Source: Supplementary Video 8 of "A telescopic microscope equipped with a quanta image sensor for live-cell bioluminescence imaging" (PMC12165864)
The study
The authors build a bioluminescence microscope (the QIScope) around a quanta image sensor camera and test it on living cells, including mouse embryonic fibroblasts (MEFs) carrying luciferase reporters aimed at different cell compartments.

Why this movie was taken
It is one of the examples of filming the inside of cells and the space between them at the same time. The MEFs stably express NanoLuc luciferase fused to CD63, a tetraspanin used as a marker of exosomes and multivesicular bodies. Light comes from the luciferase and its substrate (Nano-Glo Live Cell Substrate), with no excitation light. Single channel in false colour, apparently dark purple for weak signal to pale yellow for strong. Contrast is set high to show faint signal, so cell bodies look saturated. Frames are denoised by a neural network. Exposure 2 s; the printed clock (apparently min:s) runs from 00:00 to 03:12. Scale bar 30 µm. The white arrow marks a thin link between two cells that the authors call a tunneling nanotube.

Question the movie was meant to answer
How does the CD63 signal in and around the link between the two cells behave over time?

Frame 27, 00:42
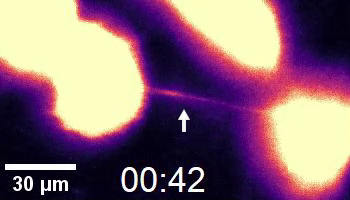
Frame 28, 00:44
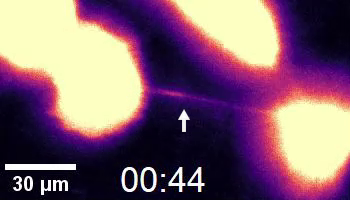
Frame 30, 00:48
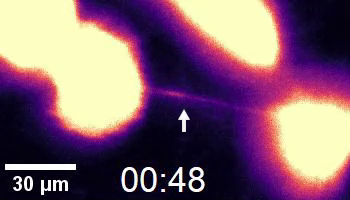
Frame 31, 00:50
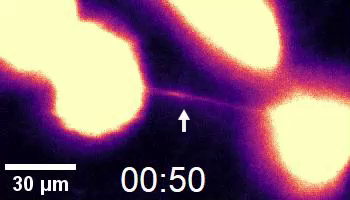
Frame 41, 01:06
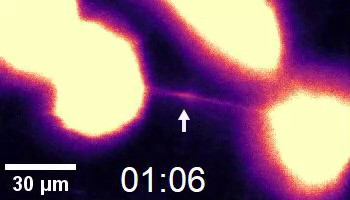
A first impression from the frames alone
The link is broad and dim behind the segment but thin ahead of it, and this boundary moves with the segment. Seen: at the start the link is a crisp line from its base. By about 01:06, and strongly after 02:28, the stretch behind the segment is a wide, soft band, while the stretch ahead stays a narrow line until haze hides it. The notes treat this as a side effect. Inference, three readings: the segment leaves behind a wider, CD63-poor tube; two apposed tubes unzip behind a moving junction; or the left part of the link is rising out of focus, so that the bright segment is partly the stretch still in focus. The last could explain the emptied base, the fading and the wake without cargo. It does not easily explain a segment brighter than the still-thin link ahead of it. This is the most serious challenge to the transport reading.

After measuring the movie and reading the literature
Cell link looks wider behind a moving segment
In one movie of one thin link between two cells, the link looks progressively wider and dimmer behind a bright CD63-carrying segment as it slides along, but whether the link loses focus, shakes, splits in two or truly widens could not be decided.

What cannot be settled comes first. This is one link in one denoised, false-colour movie, with no focal series and no raw frames. The cause of the wide trail is therefore untested, and my one shape test turned out not to favour any cause.

The pattern itself holds. A bright CD63 stretch leaves the left cell and slides right at about 0.22, then 0.13 µm/s. Behind it the link is 2.7-3.2 µm wide; ahead, 1.9-2.4 µm. Behind exceeds ahead in 5 of 5 comparable blocks with each of three background windows; four later blocks have no measurable link ahead. All 4 places tested were narrow early and wide late, so fixed haze is not the reason.

"Boundary" is too strong. Width rises as a ramp, from 2.3 µm at the segment to 3.4 µm at 20 µm behind. That ramp, tied to the segment, predicts left-out times and places (R2 0.79 and 0.79) better than place plus time (0.69 and 0.61) and at least as well as an independent hinge (0.77 and 0.70). The trail does follow the segment, but in a single event.

Summed light answers the reader's main worry. In 8 of 8 overlapping places it rises to 1.5-2.2 times its earlier value as the segment arrives, then falls. Refocusing cannot add light, so a load travels. The transport reading survives. The trail's light is less clear: 10-20% lower than ahead at matched distances, but 16-44% lower than earlier at the same place. The second figure counts against simple defocus unless the early link already held cargo.

Blur against two separating tubes is a draw: 6 against 8 of 14 zone-times, with neither fitting well everywhere. An earlier single-zone result that favoured blur does not generalise. The stage did not drift: most cell edges did not soften, and a faint nearby feature kept its sharpness, where a 0.9 µm blur would have nearly halved it. Local height change remains my leading guess at about one in three, mainly because a real tube of 2-3 µm would be far beyond published diameters. Splitting, shaking and true widening all remain.

The paper reports only cargo transfer, and the figures opened show no time course of this link. No comparable moving segment was seen in five other movies. The nearest work, bundled neuronal nanotubes with vesicle bulges, is static; a trail behind a moving load is what is left. A focal series or membrane super-resolution would decide.

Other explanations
1. Two apposed tubes separating behind a moving junction (about 25%, raised). FOR: wins 8 of 14 zone-times, wedge-shaped widening, flat-topped profiles near the base, bundles known. AGAINST: no two lines resolved; fitted half-separation is about constant at 0.6-0.9 µm, not clearly growing with distance; a passive junction does not explain a travelling rise in summed light, so it also needs cargo.
2. Sideways movement or slack (about 17%). FOR: centroid shift; the denoiser takes three frames and was trained on seven-frame means. AGAINST: the link looks straight. Untested: fast movement is lost in denoising.
3. A truly wider, CD63-poor tube (about 12%). FOR: widening follows the load and light per length falls. AGAINST: needs a tube about 2-3 µm across.
4. Haze, display scaling or compression only (about 8%). FOR: 8-bit video, unknown gamma. AGAINST: effect survives three background windows and is largest in the dark left part.
5. Focus sweep alone with no moving load (about 3%). AGAINST: summed light rises and then falls in 8 of 8 places.

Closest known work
Nearest, PMC6341166 (opened): cryo-EM of neuronal nanotubes. A link seen as one line is mostly a bundle of parallel, sometimes braided tubes (bundle 145-700 nm), and vesicles bulge out of them. Same: bulging cargo, more than one tube per link. Differs: static images of neuronal cells. What is left as new: a wide, dim trail that follows a moving load in time, in one MEF link.
PMC9806176 (opened): hovering urothelial nanotubes, mean diameters 441 and 167 nm. Differs: no trail in the passages read.
PMC11383530 (opened): CD63 found in purified nanotubes, which are not attached to the substrate. Differs: no trail in the passages read.
PMC4699001 (opened): axon zippering, vertex at 0.2-1 µm/min (1-3 induced). Differs: axons, closing, slower than 8-13 µm/min here.
PMC6334941, PMC7018976 (openings only): theory of particles in tubes and beaded tubes.

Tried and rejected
My earlier preference for Gaussian blur rested on one zone (10-14 µm); over 14 zone-times it does not hold (6 of 14), and is withdrawn. Two- against one-Gaussian fits favoured two lines even in the first seconds, where the link is visibly single, so that test fails its control. Quadratic-background fits hit width limits near the base and late. A sharp boundary was replaced by a ramp. Whole-field defocus: rejected, with a positive control. Falling overall light: rejected, background and haze rose slightly. Exact conservation of summed light: not supported.

